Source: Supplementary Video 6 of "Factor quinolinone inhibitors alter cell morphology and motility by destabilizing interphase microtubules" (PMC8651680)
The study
The authors treat two telomerase-immortalised, non-cancer human cell lines, fetal hepatocytes (FH-B) and retinal pigment epithelial cells (RPE), with FQI1, a small-molecule inhibitor of the transcription factor LSF (TFCP2), and examine microtubules, cell shape and cell movement outside mitosis.

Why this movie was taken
It is one of a set for tracking individual cells, with and without FQI1. It shows sparsely seeded RPE cells given FQI1; a separate movie shows RPE cells given vehicle (0.01% DMSO). Cells were held around G1/S with 2 mM thymidine overnight, treated with 4 µM FQI1 for 1 h, stained for 10 min with the live nuclear dye NucSpot Live 650, then filmed with FQI1 still present. Single greyscale panel; the bright signal is the nuclear dye. The asterisk marks a cell chosen for a still figure. 20x objective, one frame every 2 min for 2 h; the clock reads hours:minutes from the start of filming. Scale bar 50 µm.

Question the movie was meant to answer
How, and how far, do individual RPE cells move over 2 h in the presence of FQI1?

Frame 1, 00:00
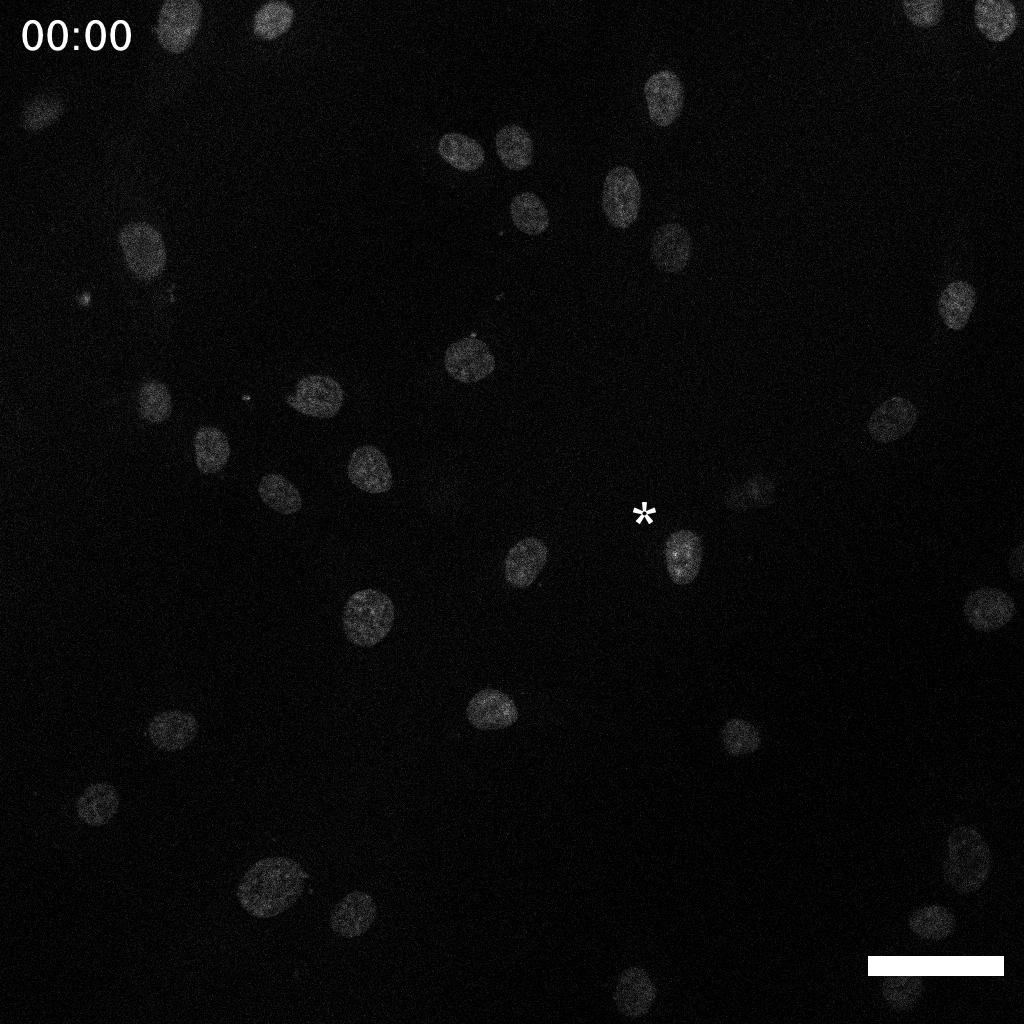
These are retinal pigment epithelial cells, seeded sparsely so that each has free substrate to crawl over. NucSpot binds DNA, so nuclei dominate the picture; a barely visible haze, probably cytoplasmic dye, extends from a few of them, but cell edges, actin and microtubules are unseen. In a crawling cell, actin polymerisation pushes out a lamellipodium, adhesions grip the substrate and myosin II retracts the rear. Microtubules help keep one front dominant by delivering membrane and regulating Rho-family signalling and adhesion turnover. The nucleus is coupled to actin and microtubules through LINC complexes, so its path reports the cell's travel, though it can also shift or rotate within a stationary cell. The experiment asks how that travel proceeds with FQI1 present. Filming starts after an hour of drug, so this is not an untreated baseline.

The cells are in interphase: thirty-odd mostly smooth, oval nuclei, roughly 13–25 µm long, have finely textured chromatin, and none shows clear condensed mitotic chromosomes, which is consistent with the thymidine hold but does not prove that it worked in every cell. Most lie well apart, with a few loose groups. One nucleus left of centre tapers to a point on one side, perhaps from local cytoskeletal pulling, though a fixed nuclear bleb would look similar. Nuclear elongation alone does not reveal direction or speed; later frames must supply both.

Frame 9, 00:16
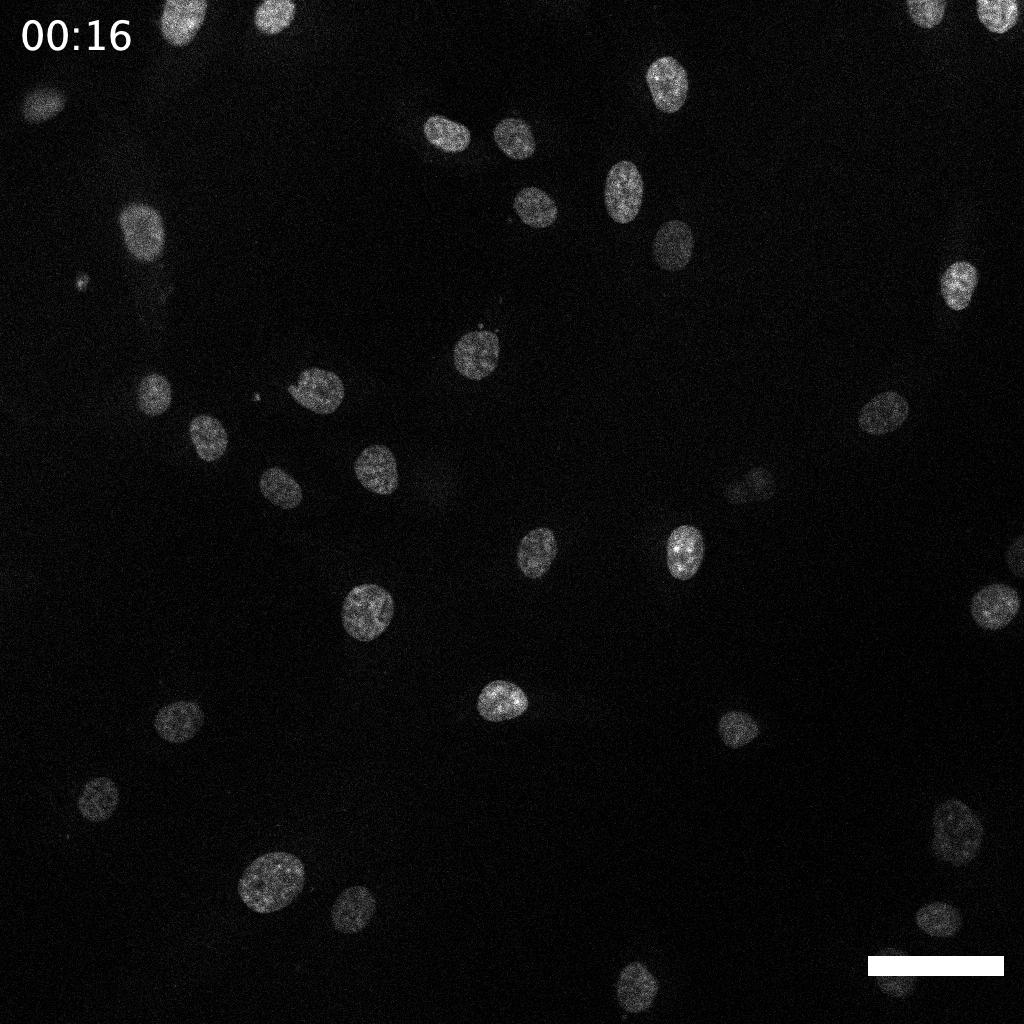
Individual RPE cells are crawling unevenly and in different directions, so some actin-driven movement persists with FQI1 present. Nearly every nucleus shares a displacement of about 2 µm, which is probably stage drift. Allowing for that, many nuclei, including the marked one, have barely moved, while several have gone about 3–5 µm. One in the upper trio has pulled some 7 µm away from its neighbours, and a faint one in the lower-right group has gone about 8–9 µm. The fastest thus average roughly 0.5 µm/min, but without the vehicle movie this cannot show whether FQI1 slows them.

One nucleus of the trio tilts while shifting little, probably turned by microtubule motors or actin flow. The pointed nucleus keeps its tip and notch while staying in place, favouring a fixed shape over a pull that leads to travel.

NucSpot brightens gradually in most nuclei, sharpening chromatin foci. Continued dye binding is the likeliest cause; outlines stay interphase-like, with no sign of mitotic condensation.

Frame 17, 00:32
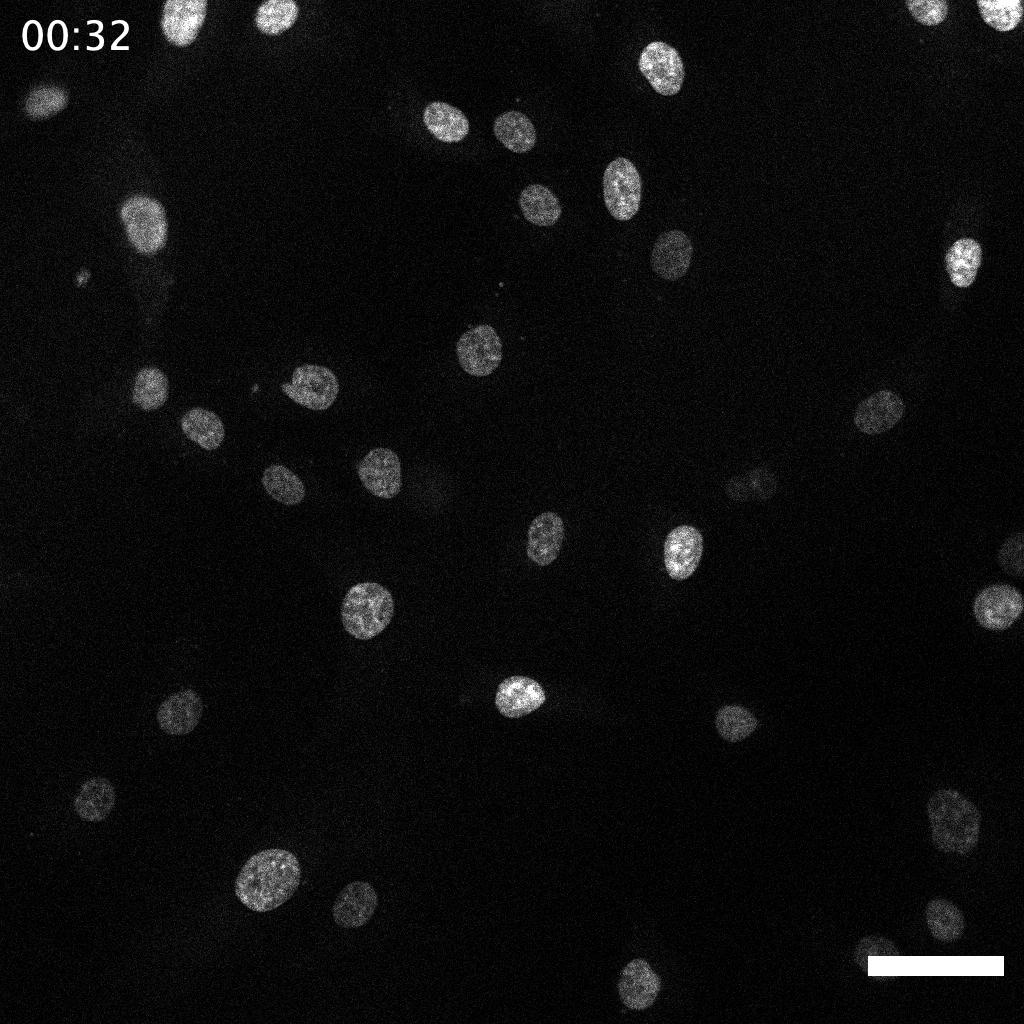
A mobile minority of the RPE cells keeps crawling while most of the cells nearly hold position, so FQI1 has not abolished directed movement. After allowing about 1 µm of shared drift, nuclei near the right edge, in the lower centre and at the lower-right corner advance roughly 6–7 µm in 16 min, about 0.4 µm/min. The first two progress fairly steadily, which suggests a sustained front and repeated rear retraction.

Weak haze, probably cytoplasmic dye, is now clearer around a few nuclei. At the right-edge nucleus it reaches some 15 µm ahead along the path and forms only a short tail behind, which fits an elongated cell body with a leading lamella, although the true edges are unlabelled. Neighbours head in different directions, arguing against collective flow.

The nucleus just above centre-field's lower half narrows slightly as it travels about 5–6 µm, perhaps from cytoskeletal squeezing or tilt. Another at lower right turns markedly with little travel, so rotation is again separable from migration. No nucleus shows mitotic condensation.

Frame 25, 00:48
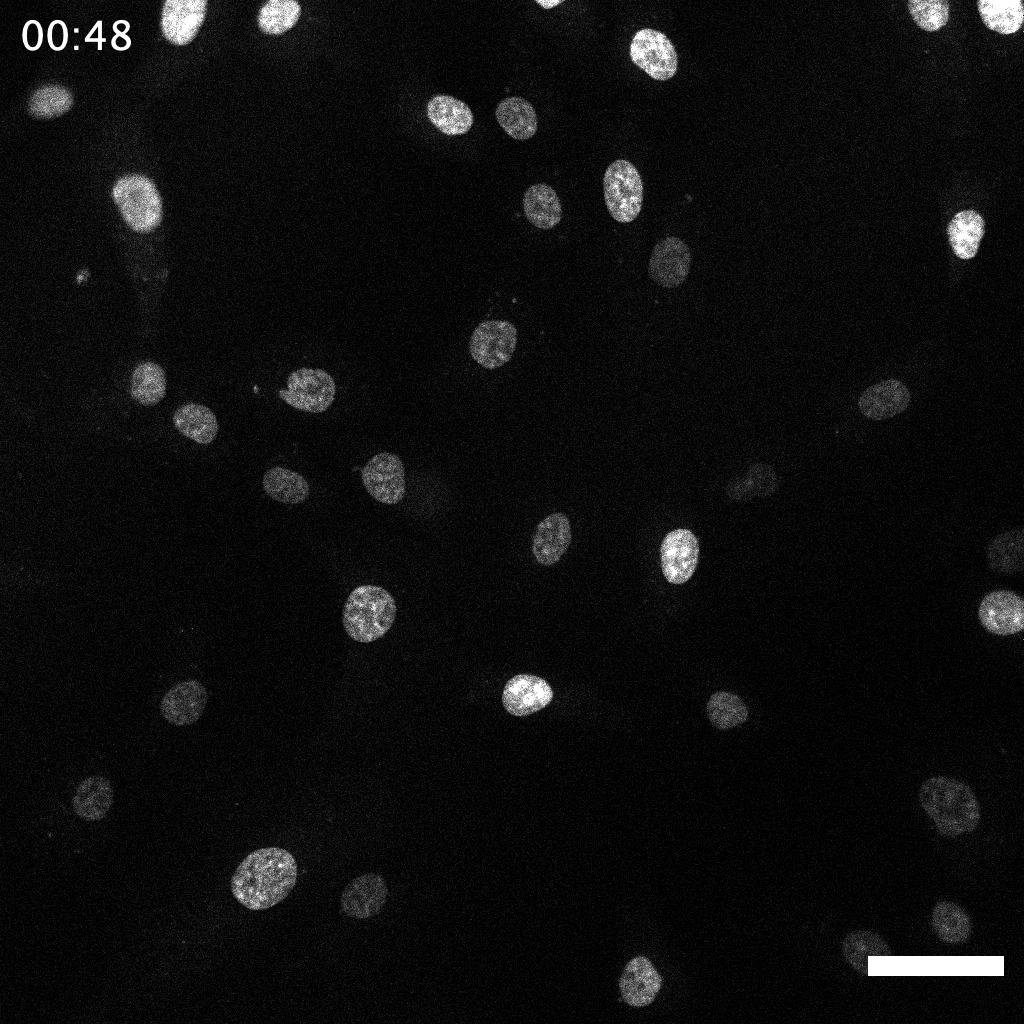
Persistence now separates some RPE cells from the rest. The cell near the right edge keeps its heading and its nucleus advances about 10 µm, roughly 0.6 µm/min, so at least one cell holds a stable front with FQI1 present. Shared drift is under about 1 µm here, and many neighbours move no more than 1–2 µm.

The upper-left cell behaves differently: its nucleus barely moves for the first 6–8 minutes, then travels most of its 8 µm away from a faint, tapering cell body behind it. That tail does not visibly shorten as the nucleus draws away, so actomyosin or LINC-coupled forces are probably moving the nucleus forward before the rear detaches. Repositioning within a stationary cell would look similar until the tail retracts.

Several others advance 5–6 µm on different headings, and one nucleus enters across the upper edge, all consistent with independent crawling. Nuclei remain interphase-like. Without the vehicle movie, FQI1's effect on speed stays open.

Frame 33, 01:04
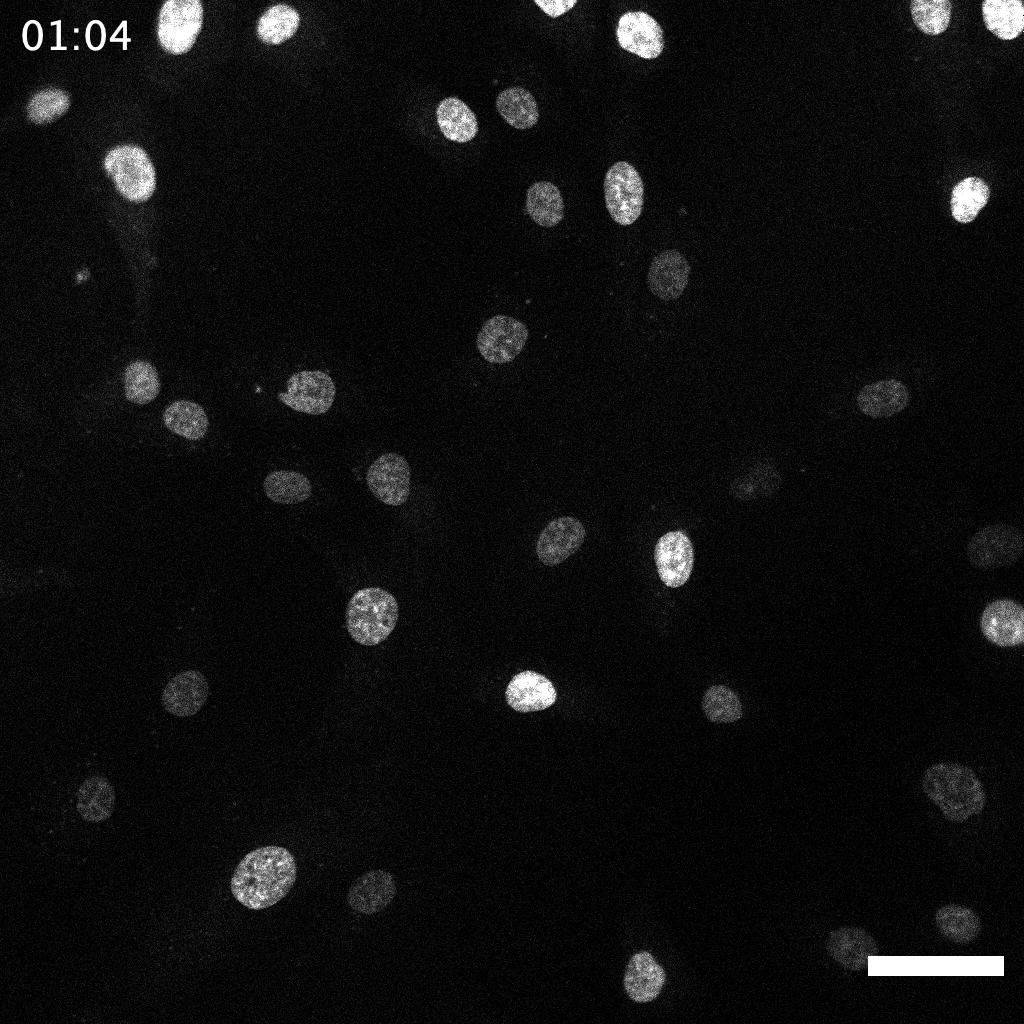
The most motile RPE cells are still moving, and one now appears to release its rear, so prolonged FQI1 exposure has not stalled them. The cell near the right edge keeps its heading: its nucleus advances another 12–13 µm, about 0.8 µm/min. The short faint tail behind it disappears between about 00:52 and 00:58, and at that moment the nucleus jumps some 3 µm in 2 min. Rear adhesions letting go under myosin tension would do this, though neither is labelled. Large nuclei elsewhere stay within a micron, so drift cannot explain it.

The upper-left nucleus advances about 11 µm more, yet the faint cell body behind it stretches rather than shortens. Some 19 µm of travel since 00:32 makes repositioning within a stationary cell less likely, though still possible. Its rear adhesions probably remain attached. Microtubules promote adhesion turnover in other cells [PMC11217342], so FQI1 could contribute, but untreated crawling cells also trail tails.

A nucleus near the upper edge creeps for about ten minutes, then covers most of its 8 µm in the last six, approaching 1 µm/min, perhaps as a rear adhesion releases. One at lower right turns from upright to nearly sideways with little travel.

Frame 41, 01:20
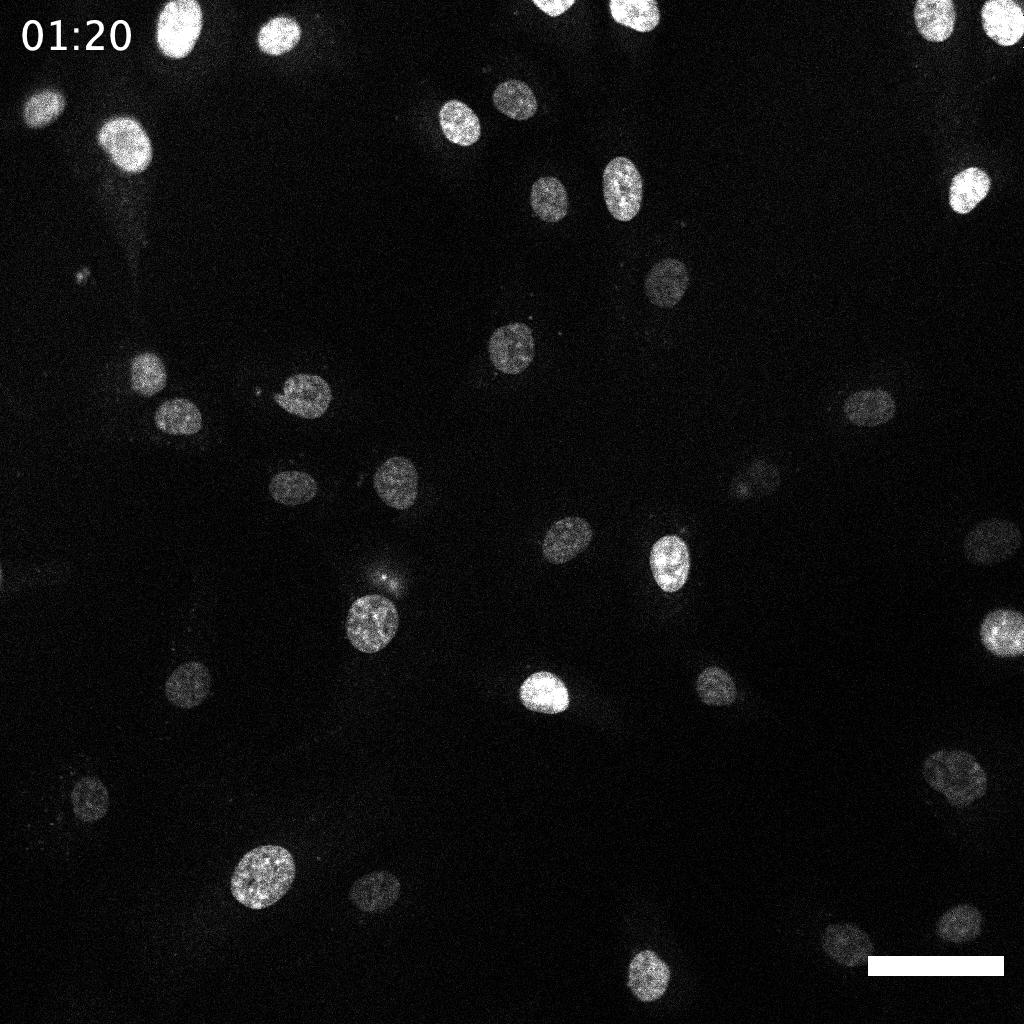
The upper-left RPE cell now seems to bring its rear along, so it is travelling as a whole cell with FQI1 still present. Its nucleus advances about 10 µm, and the kink and visible end of its faint tail shift the same way by several microns. This weakens the idea of a nucleus repositioning in a stationary cell and suggests that rear adhesions are releasing or sliding under actomyosin tension, though the tail remains long and faint.

Speed is changing from cell to cell. Nuclei beside the right edge advance no more than about 4 µm, so the earlier fast run there has ended. One at the upper edge moves about 8 µm, mostly in the first ten minutes, while one at lower right covers 7 µm. Several large nuclei barely move, and another at lower right again turns in place.

A blurred body that has lain faintly beside a nucleus above mid-field since filming began probably now leaves it: from about 01:06 haze shifts to a large interphase nucleus, where bright specks sharpen after 01:12. Its free gliding and changing focus suggest debris or a dead cell loosely attached above the layer; no nucleus there is seen breaking up or entering mitosis.

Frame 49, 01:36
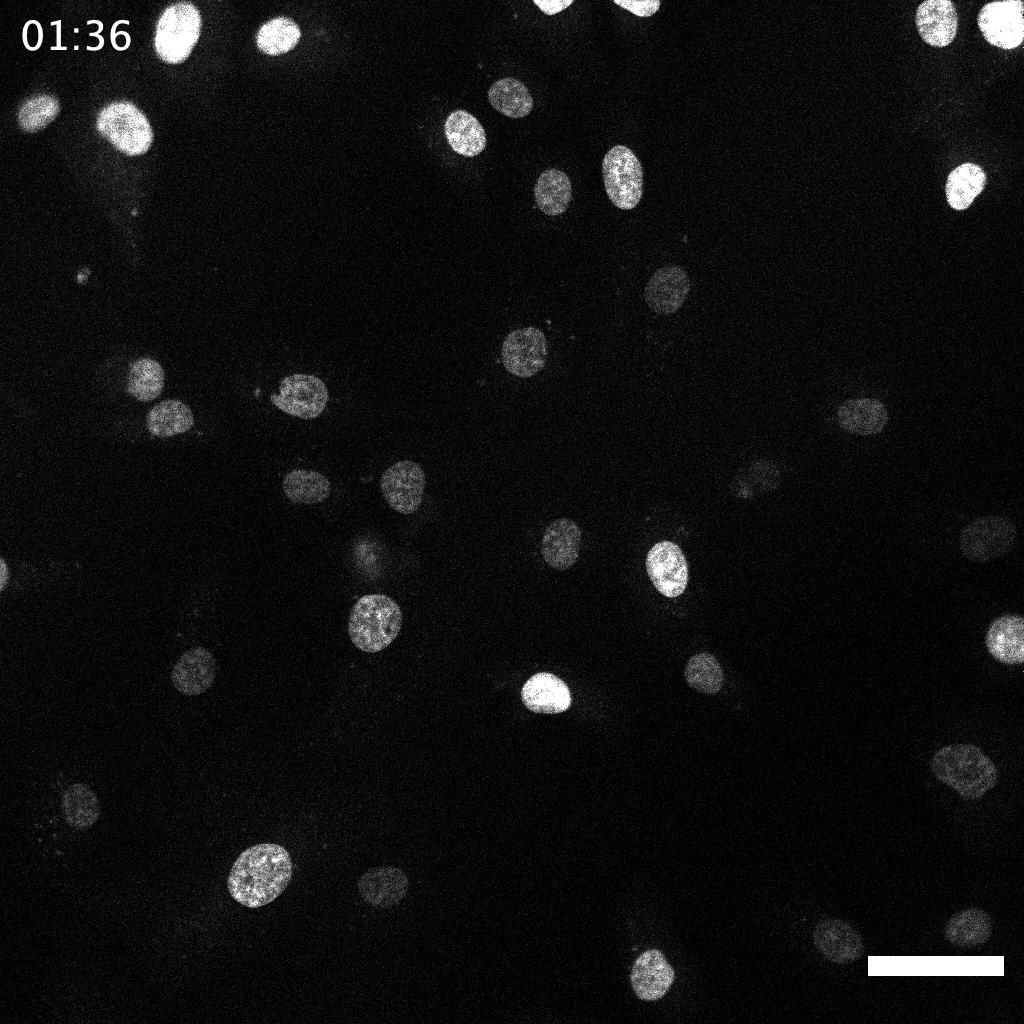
The upper-left RPE cell is still migrating with FQI1 present, and its rear now keeps pace. Its nucleus advances about 6 µm at a steady 0.4 µm/min, slower than before, while the visible end of the faint tail draws in by roughly 10 µm. The cell is therefore probably shortening as rear adhesions release under myosin tension, although fading of the haze makes the tail's end uncertain.

Elsewhere, movement stays modest and uncoordinated. One nucleus toward the lower right covers about 6 µm, several others go 4–5 µm on different headings, and large nuclei shift about 1 µm or less. The bright lower-centre nucleus creeps on until about 01:28, then slips back some 2 µm, the first hint that it is changing direction. One near the upper centre gains speed in the last eight minutes. A nucleus just below mid-field turns from oblique to nearly upright, mostly after 01:30, with little travel.

The hazy body beside the large nucleus shifts about 10 µm, loses its bright specks and blurs. Movement that free, with changing focus, again fits loose debris or an overlying dead cell rather than an adherent neighbour. Nuclei still look interphase.

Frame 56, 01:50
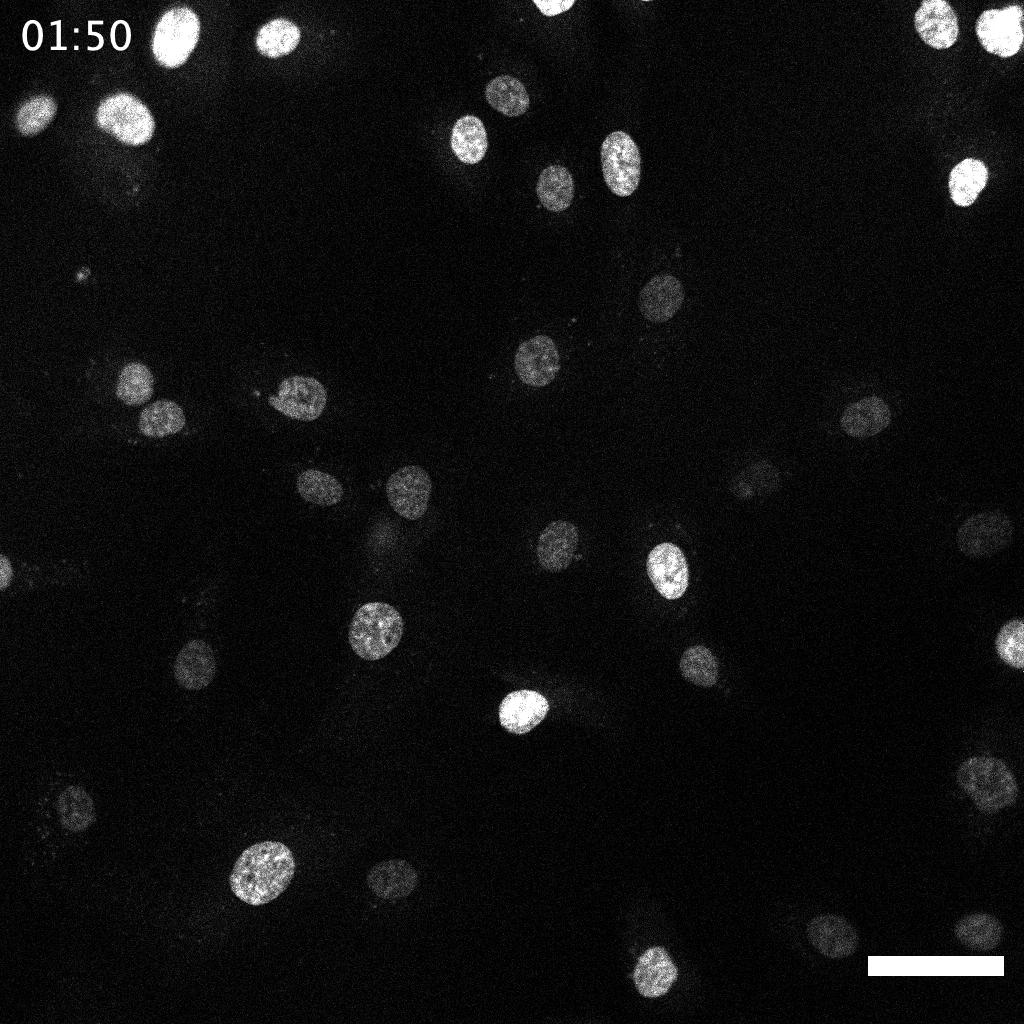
The bright lower-centre nucleus reverses and runs back toward where it started, so fast nuclear movement is still possible nearly three hours into FQI1 treatment, but it need not be forward migration. It travels about 11 µm against its earlier heading, some 9 µm of it before 01:44 at just over 1 µm/min, then slows and turns oblique. The faint cytoplasmic haze that had extended ahead of it moves much less and is left behind it. The nucleus is therefore probably being pulled back within a cell body that largely stays put, by microtubule motors or actomyosin through LINC complexes; a whole cell starting to repolarise would look similar.

A large nucleus at lower right also covers about 10 µm, mostly early, and turns off its earlier course. It loses some of its indentation, perhaps as uneven cytoskeletal load relaxes.

The upper-left cell's nucleus slows to about 3–4 µm, while a speck in its tail moves some 8 µm toward it and the haze becomes more compact. This strengthens the case for rear retraction. Several others move 4–5 µm on separate headings; large nuclei nearby barely shift.

The hazy body sharpens into bright clumps from 01:38 to 01:44, then blurs, so its earlier loss of specks was probably defocus: likely a loosely attached dead cell or debris above the layer.

